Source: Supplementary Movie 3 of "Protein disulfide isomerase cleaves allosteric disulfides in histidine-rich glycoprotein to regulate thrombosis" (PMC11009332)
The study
The authors study how protein disulfide isomerase (PDI), an enzyme secreted by activated vascular cells after vessel injury, acts on plasma proteins involved in clotting. They injure small arteries of living mice with a laser and film the injury site by intravital microscopy.

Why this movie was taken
It follows antithrombin, an anticoagulant plasma protein that can bind heparan sulfate on the vessel lining. Two panels, each an arteriole in the cremaster muscle of a wild-type male mouse: left, vehicle (Veh); right, Rutin (quercetin-3-rutinoside, a PDI inhibitor, 5 µg/g body weight), infused before injury. Green is an infused Alexa-488-labelled antibody against antithrombin, laid over a greyscale image of the tissue. Scale bar 30 µm. Playback is 16 times the recorded speed; no clock is printed and the time of the laser injury is not marked.

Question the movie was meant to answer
Where, when and how much antithrombin signal is seen around a laser injury, and does it differ between vehicle and Rutin?

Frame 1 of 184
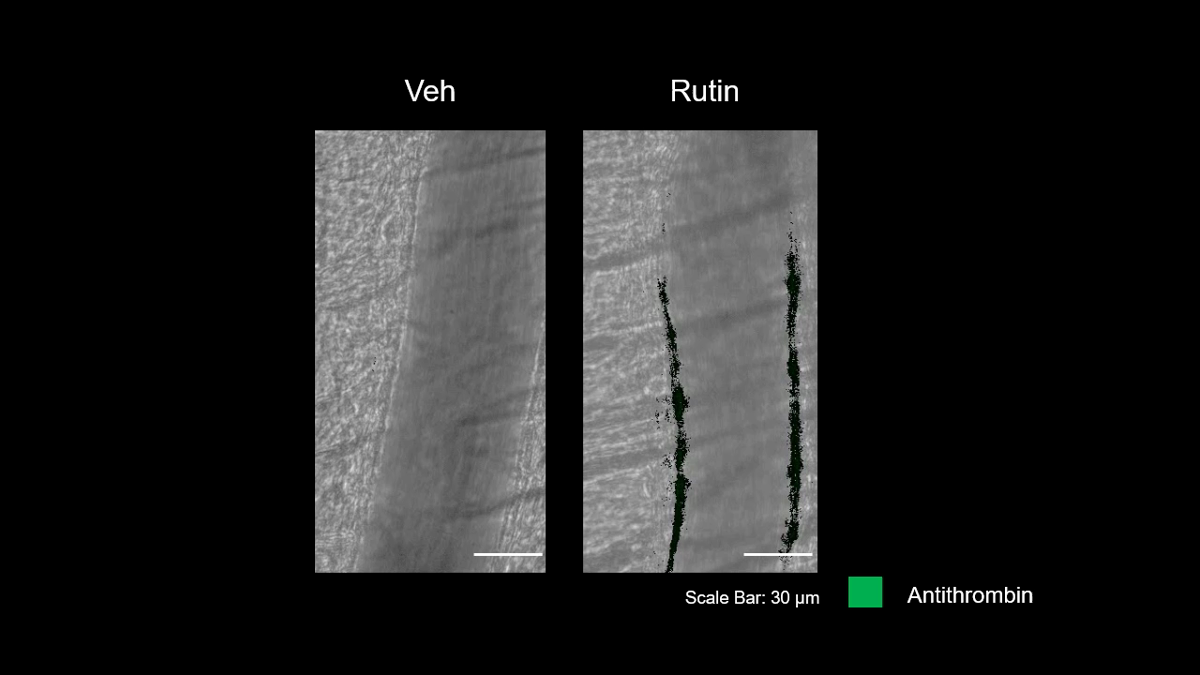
Each arteriole, roughly 50 µm wide, carries fast-flowing blood through cremaster muscle, its lumen lined by endothelium that normally keeps clotting in check. Part of that protection comes from antithrombin, which circulates in plasma and inhibits thrombin and factor Xa. Heparan sulfate on the vessel lining binds it and speeds up this inhibition. Laser injury activates endothelium and platelets, which secrete PDI. The experiment asks whether that PDI changes how much antithrombin gathers at the injured wall, with Rutin blocking the enzyme.

Both vessels look open: the lumens are smooth and blurred by flow, with no platelet mass or wall disruption visible, so they are either uninjured or too early to show a thrombus. Yet they already differ. In the Rutin vessel, antithrombin marks long stretches of both walls in thin, patchy lines, while the vehicle wall has almost none. The signal is faint, apparently just above the display threshold, and its spread along both sides fits binding to the endothelial surface, probably through heparan sulfate, better than capture at one wound. Rutin may favour this binding, but if injury has not happened yet, injury-released PDI cannot explain the difference. Variation between vessels, antibody level or threshold could also contribute.

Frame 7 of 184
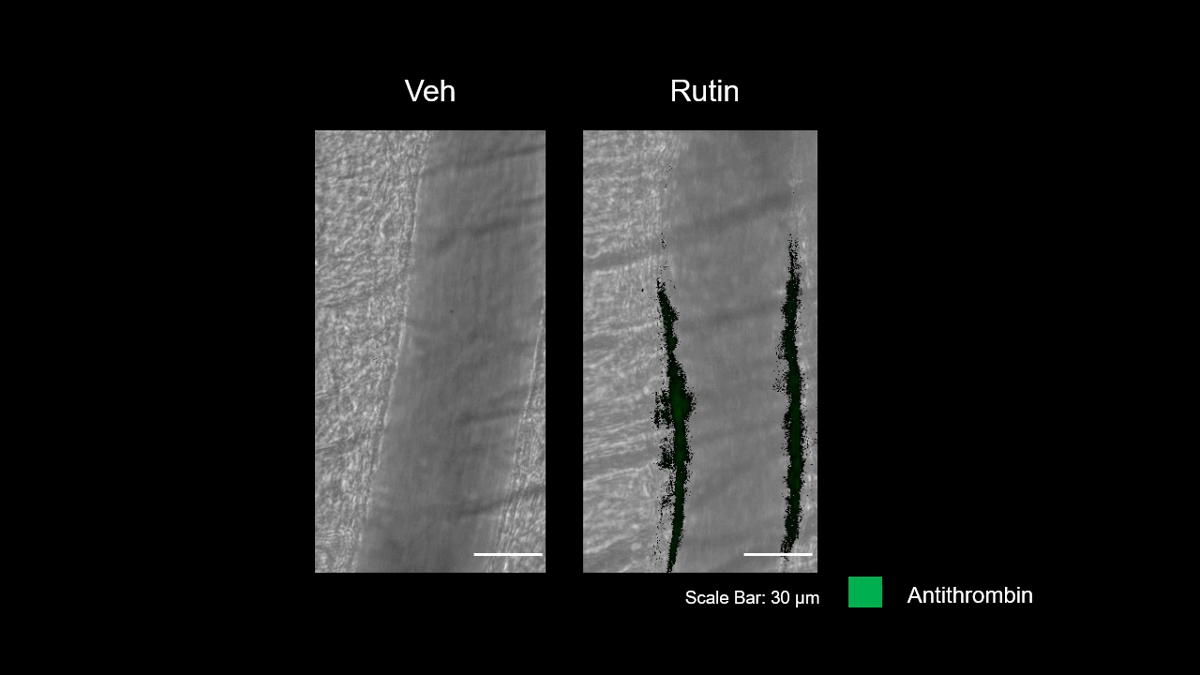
The Rutin vessel holds its antithrombin roughly steady for most of this interval, the patches along its walls only flickering near the detection limit. Then, within a single frame, the signal strengthens and broadens along both walls. The gain is largest midway along the wall nearer the exposed muscle, where a thickened patch bulges slightly into the lumen and specks appear on its tissue side.

That bulge could mark the laser injury, with antithrombin gathering on newly activated endothelium, but no platelet mass or wall break confirms it. The opposite wall brightens at the same moment, so local capture cannot be the whole explanation. More labelled antithrombin or antibody may have reached the endothelial surface, though a step this abrupt could also come from a small shift in focus or in fluorescence detection lifting existing signal above threshold. The vehicle vessel stays open, with almost no signal, so the difference between the vessels has widened, but its link to PDI remains unproven.

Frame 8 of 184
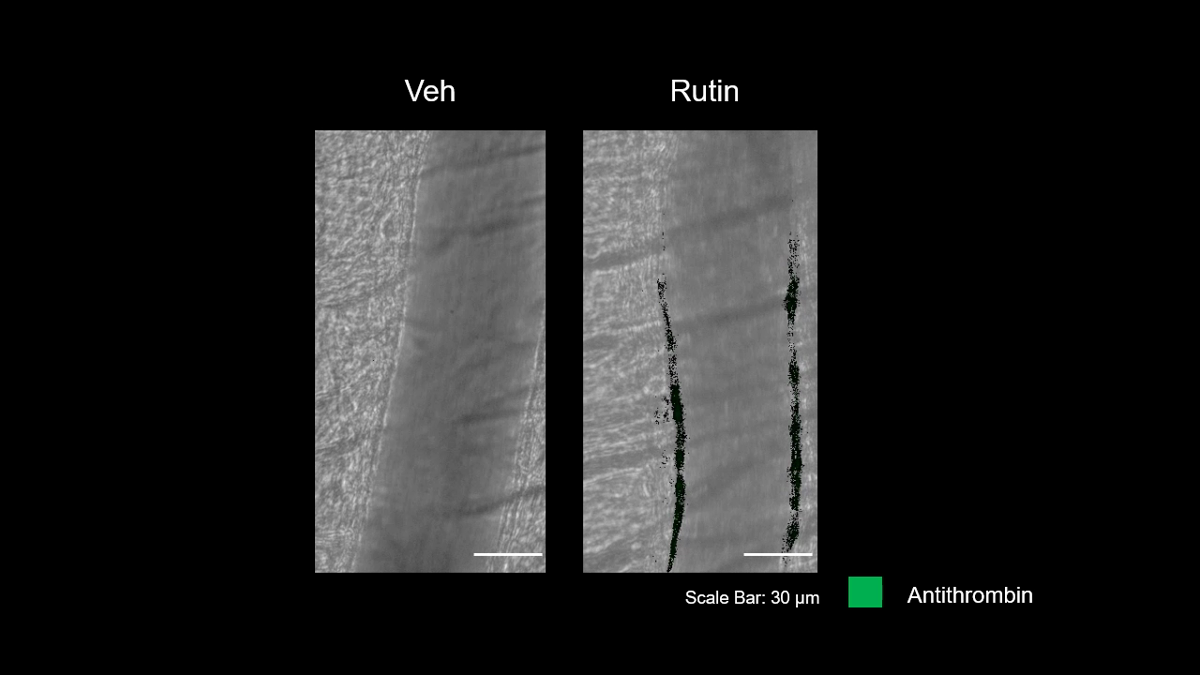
The antithrombin on the Rutin vessel's endothelium did not keep building up. Within one frame the signal thins back to narrow, broken lines along both walls, and the bulge into the lumen disappears. A few specks remain on its tissue side, beside a short, denser stretch of wall.

This weakens my earlier suggestion that the bulge was antithrombin gathering at an injury, since captured protein should have persisted or grown. Antithrombin does bind heparan sulfate reversibly, but plasma keeps resupplying it, so simultaneous release from both walls is unlikely. The wall positions, muscle texture and sharpness hold steady through the rise and fall, so tissue movement or refocusing is also a poor explanation. A momentary rise in detected fluorescence fits best.

What persists is the wall-lining pattern, consistent with an endothelium-bound pool. The vehicle vessel remains bare, so the difference between the vessels stands, smaller than it looked a frame ago. Both lumens stay open, with no platelet mass to show that injury has occurred.

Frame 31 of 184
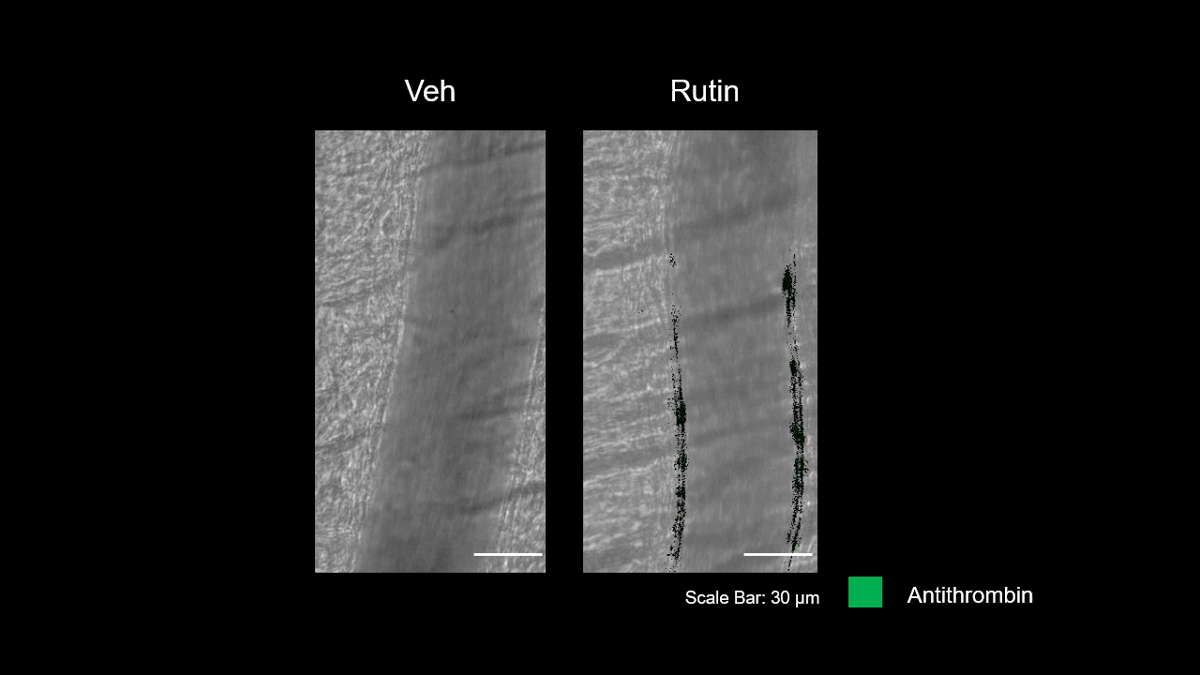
The Rutin vessel's wall-bound antithrombin is slowly fading rather than building up, so no wound is yet capturing it. The labelled area falls by nearly half on the wall nearer the exposed muscle and by roughly a quarter on the opposite wall. The long, patchy lines remain, and their denser patches shift from moment to moment, so no single stretch of endothelium is clearly gaining. The few specks on the tissue side have faded, removing the last local hint of an injury there. Slow release to plasma, bleaching of the label or focus drift could each lower so faint a pool.

About midway through the interval, the line on the wall nearer the exposed muscle thins and both lines partly split into parallel strands. Slight movement through the focal plane could do this. So could antithrombin at two depths: in other tissue, antithrombin-binding heparan sulfate lies mostly beneath the endothelium, with little facing the blood (PMC12618072). The two cannot be separated here.

The vehicle endothelium stays bare, and neither vessel shows a platelet mass, so the difference still cannot be tied to injury-released PDI.

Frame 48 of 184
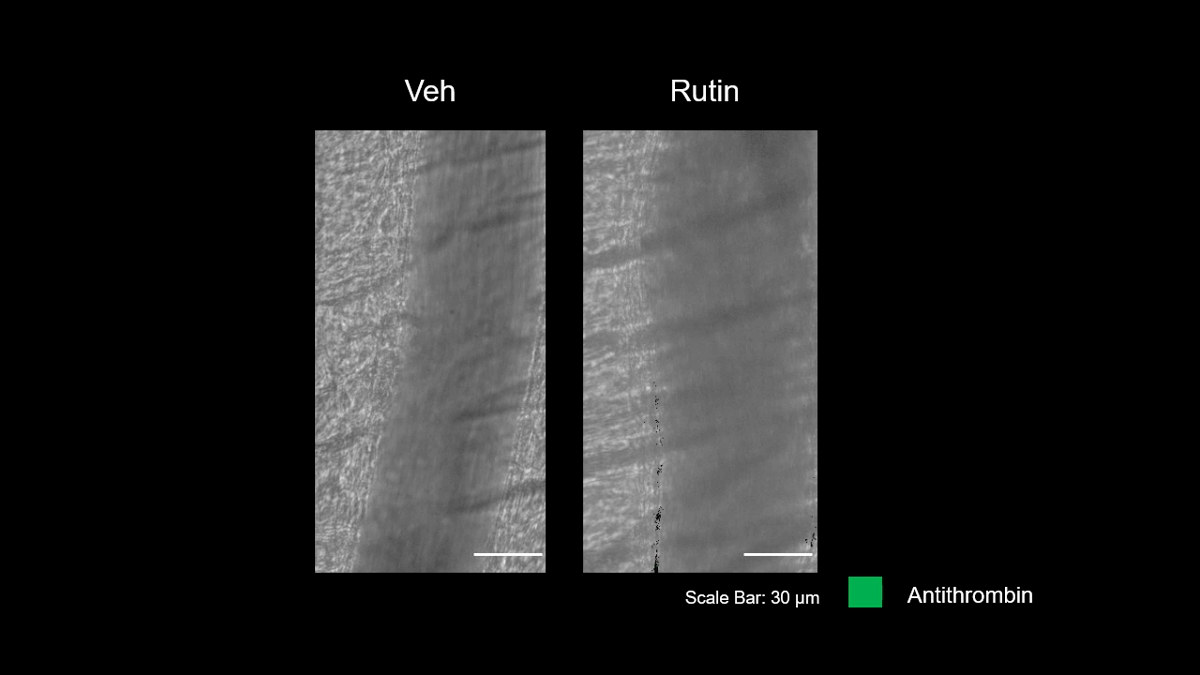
The injury probably falls at the end of this interval, in both vessels. The vehicle endothelium's smooth, bright edge beside the exposed muscle abruptly turns ragged and speckled along a local stretch, as expected when the laser damages that wall. No antithrombin gathers there yet, and no thrombus is visible.

The Rutin vessel keeps its patchy antithrombin on both walls for most of the interval. Then, essentially within one frame, the lines collapse to broken specks on the muscle-side wall and a trace opposite. In the same frame the walls move apart by roughly 30%, from about 51 to 66 µm, and the blood column darkens slightly, while the crossing muscle bands barely shift. Smooth muscle relaxation could widen an arteriole, but it would not be expected to remove antithrombin from both walls at once. A refocus or a break in recording around the laser shot fits this combined step better.

The loss therefore should not be read as release from heparan sulfate, and the vanished difference between vessels says nothing yet about PDI.

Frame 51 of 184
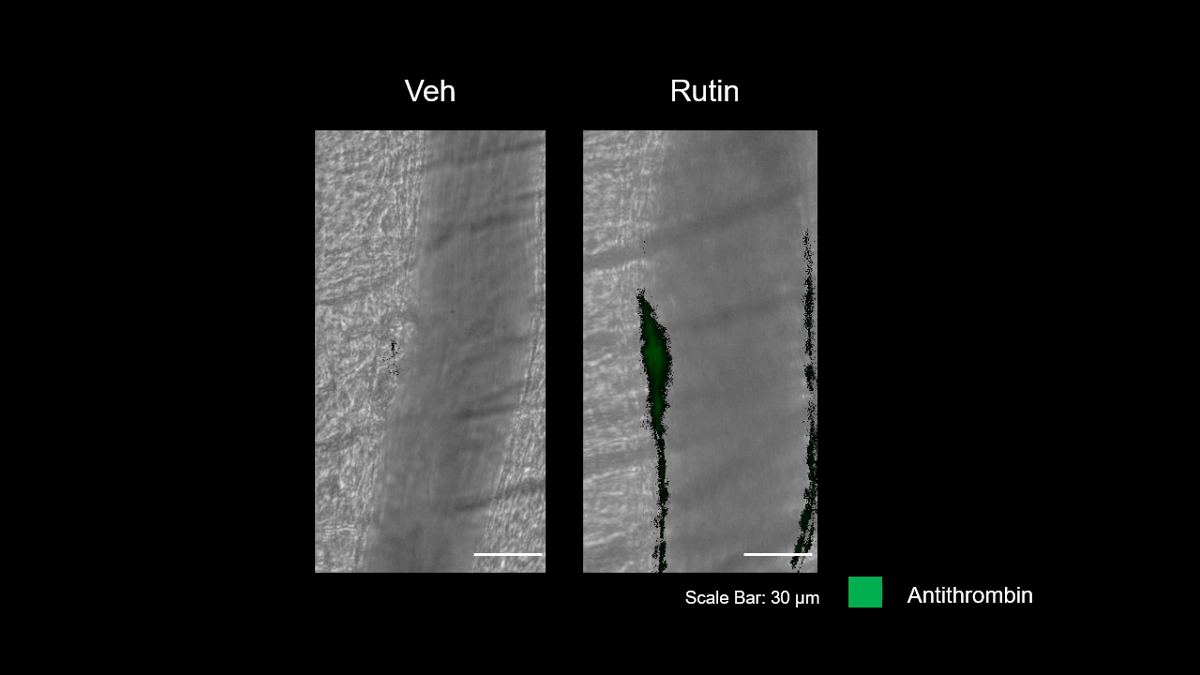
Antithrombin now gathers at one stretch of the Rutin vessel's wall, the first clearly localized accumulation. The thin line on the wall nearer the exposed muscle fills in over two frames, then swells in the next into a spindle over 60 µm long and roughly 13 µm wide, brightest at its core and straddling the wall edge. This probably marks the laser injury. Heparan sulfate uncovered in the damaged wall could hold antithrombin there, and leaking plasma or complexes with newly made thrombin could add to it; the label cannot separate these.

The opposite wall regains a patchy line covering more area than just before the loss, so part of the rise is general. The walls stay about 66 µm apart, so signal returns without the vessel returning to its earlier outline. The spindle far exceeds the shared gain, but must persist, unlike the earlier bulge.

In the vehicle vessel, the first few specks appear exactly along the ragged, speckled stretch of wall, which supports injury there. The vessel also begins to narrow on both sides, probably as its smooth muscle contracts. With PDI active, little antithrombin is detected so far.

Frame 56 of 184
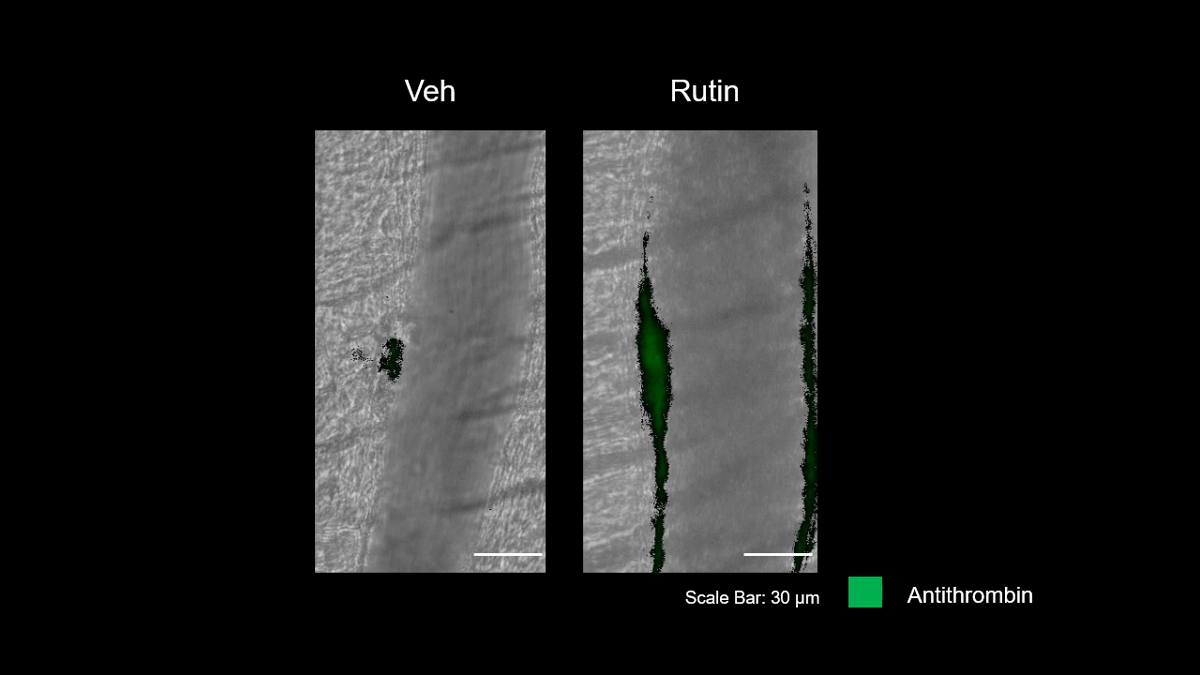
The vehicle arteriole is constricting after its injury. Both walls move inward while the muscle texture stays sharp, so the vessel is now roughly 15 to 20% narrower than before injury, probably through smooth muscle contraction. That would reduce blood loss and change the flow that delivers platelets and antithrombin.

Both wounds hold a lasting local pool of antithrombin, which supports laser injury at both. The vehicle wall's few specks fill in within about three frames to a patch roughly 20 by 11 µm, then hold steady. It lies at the muscle-side wall edge, with fainter specks farther into the tissue, so plasma antithrombin probably leaks through damaged endothelium and is retained in the wall or matrix.

The Rutin spindle dips for one frame together with the opposite wall, suggesting a detection change, then recovers past its earlier size and about doubles in total signal over the interval. The opposite wall also more than doubles in labelled area, so antithrombin increases, or becomes more detectable, away from the wound as well. Rutin may preserve heparan sulfate binding along the vessel, but the pre-existing difference limits that inference. Neither lumen shows a clear obstructing thrombus.

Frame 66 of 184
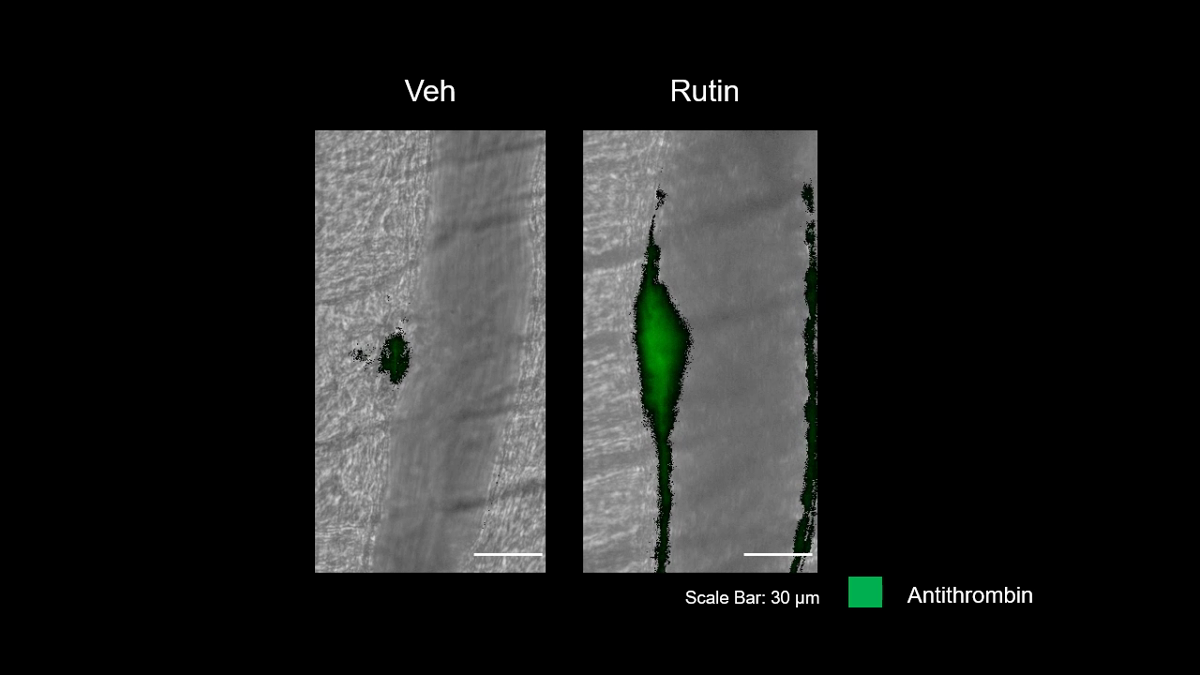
Antithrombin is building up fast at the Rutin wound, and mainly toward the blood. The spindle widens from about 15 to 25 µm and its total signal rises about two and a half times, while its tissue-side edge moves only about 2 µm. The opposite wall brightens with it for the first half of the interval, then falls back to where it began while the wound keeps gaining. A general rise may therefore contribute at first, but cannot explain the later local growth.

Flowing plasma probably keeps delivering antithrombin to the injured surface, where heparan sulfate or newly made thrombin could retain it. Its roughly 9 µm advance into the lumen suggests that some sits in material on the wall, perhaps a small thrombus, although glow from a brighter core could exaggerate the width.

The vehicle vessel stays constricted. Its antithrombin patch grows by well over half in area, to about 23 by 13 µm, but remains far smaller and at the wall edge. Beside it the blood column starts to bend inward by about 5 µm, perhaps the first platelets piling up. The difference now includes local accumulation, as expected if PDI limits antithrombin retention, but unequal injuries could also produce it.

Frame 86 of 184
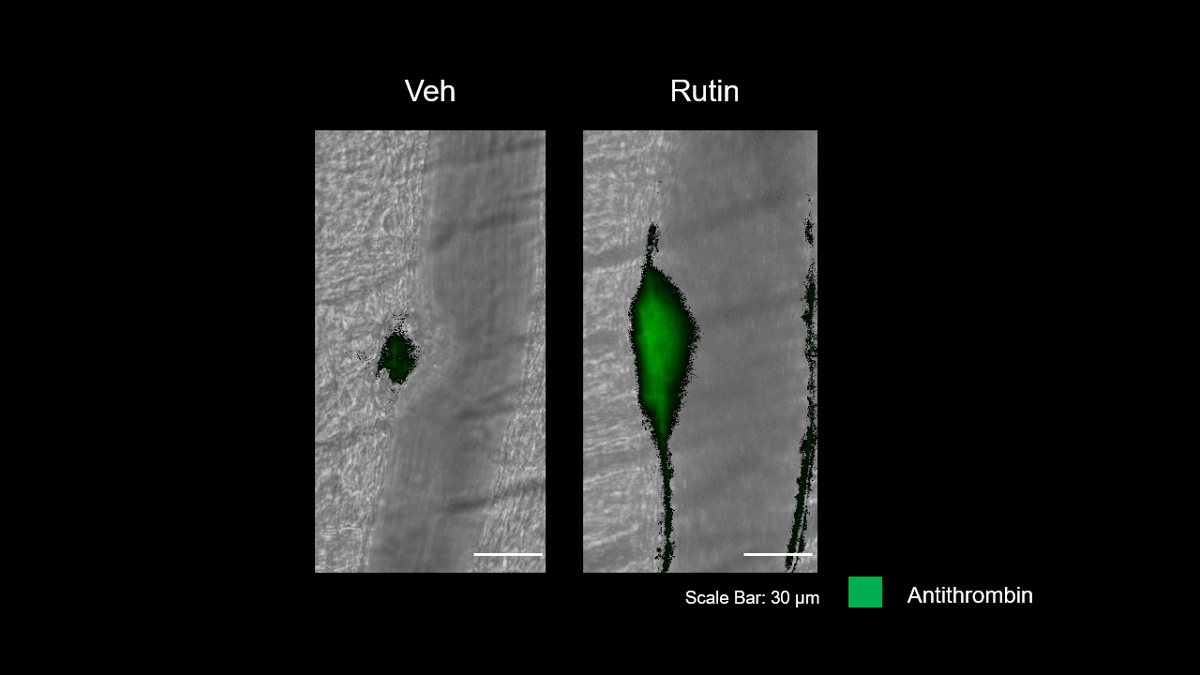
The vehicle wound now appears to be building a thrombus, the first distinct one in either vessel. Beside the antithrombin patch, a pale, rounded mound displaces the blood column by roughly 15 to 20 µm from the original wall line and narrows the lumen; it grows mostly in the first half of the interval. It is probably mostly platelets, but they are unlabelled, and wall swelling could contribute. Away from the mound, one stretch of the constricted vessel partly reopens. Antithrombin spreads modestly, to about 25 by 18 µm, and stays at the mound's base. It therefore seems to be held in the damaged wall, while most of the clot has little detectable antithrombin.

The Rutin wound keeps gaining antithrombin, but more slowly: its deposit widens from about 25 to 30 µm, still mainly toward the blood, and its bright core spreads. The lines on both walls meanwhile thin and break, so the gain is local. Any mound there could be hidden beneath the opaque label. PDI inhibition favouring antithrombin retention over clot growth would fit, and Rutin blocked platelet thrombi in this injury model elsewhere (PMC5321760), but one vessel of each, with possibly unequal injuries, cannot prove it.

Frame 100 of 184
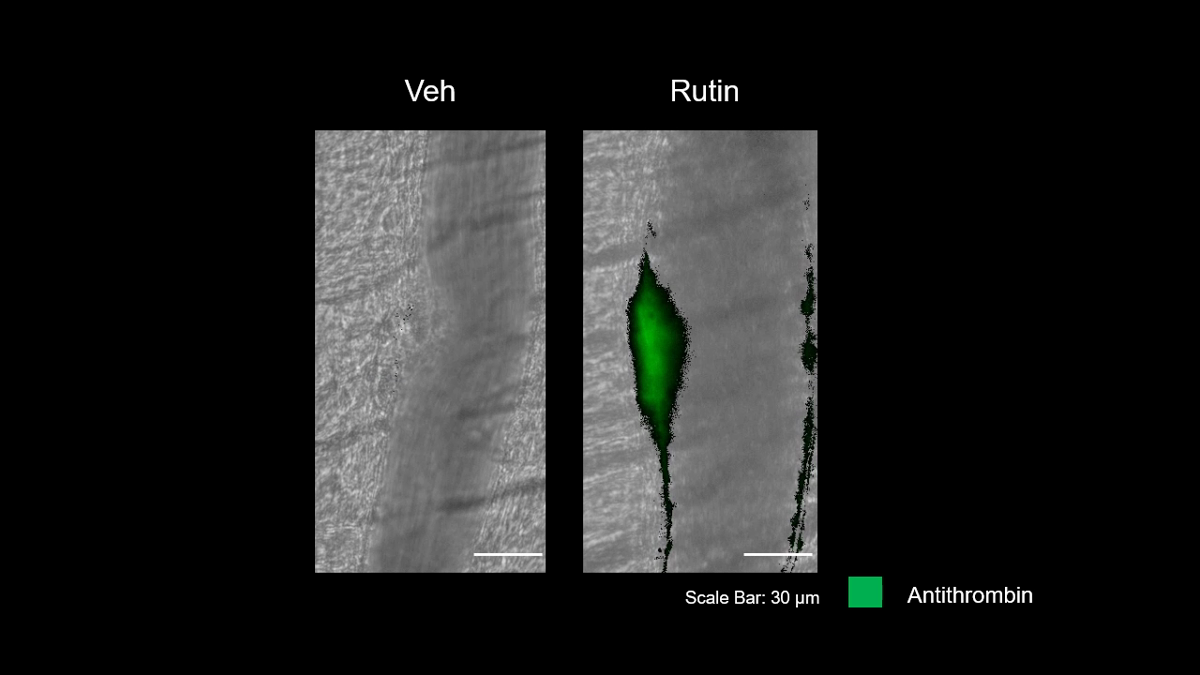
The vehicle wound loses about half of its labelled antithrombin area within roughly four frames, early in the interval, while its thrombus-like mound remains. The patch then holds near that size until it blinks out to scattered specks in the last frame. The first loss is quick but leaves a stable remainder, so part of the pool seems weakly held: antithrombin, or its complexes with thrombin, may be washing out of the damaged wall, or the reshaping mound may cut off resupply. The final drop is too sudden to read as release, because the wall and mound look unchanged; it is more likely lost detection of a faint signal.

The mound still displaces the blood column, but its bulk shifts along the wall toward one end of the patch, as platelets rearrange or are shed at the other end.

The Rutin deposit also loses a little, roughly a tenth of its signal, as its lumen-facing side draws back from about 30 to 28 µm in width. Its bright core stays, suggesting that antithrombin in the wall is held better than that facing flow. The contrast now includes persistence as well as amount, consistent with PDI inhibition stabilizing retention, though unequal injuries remain possible.

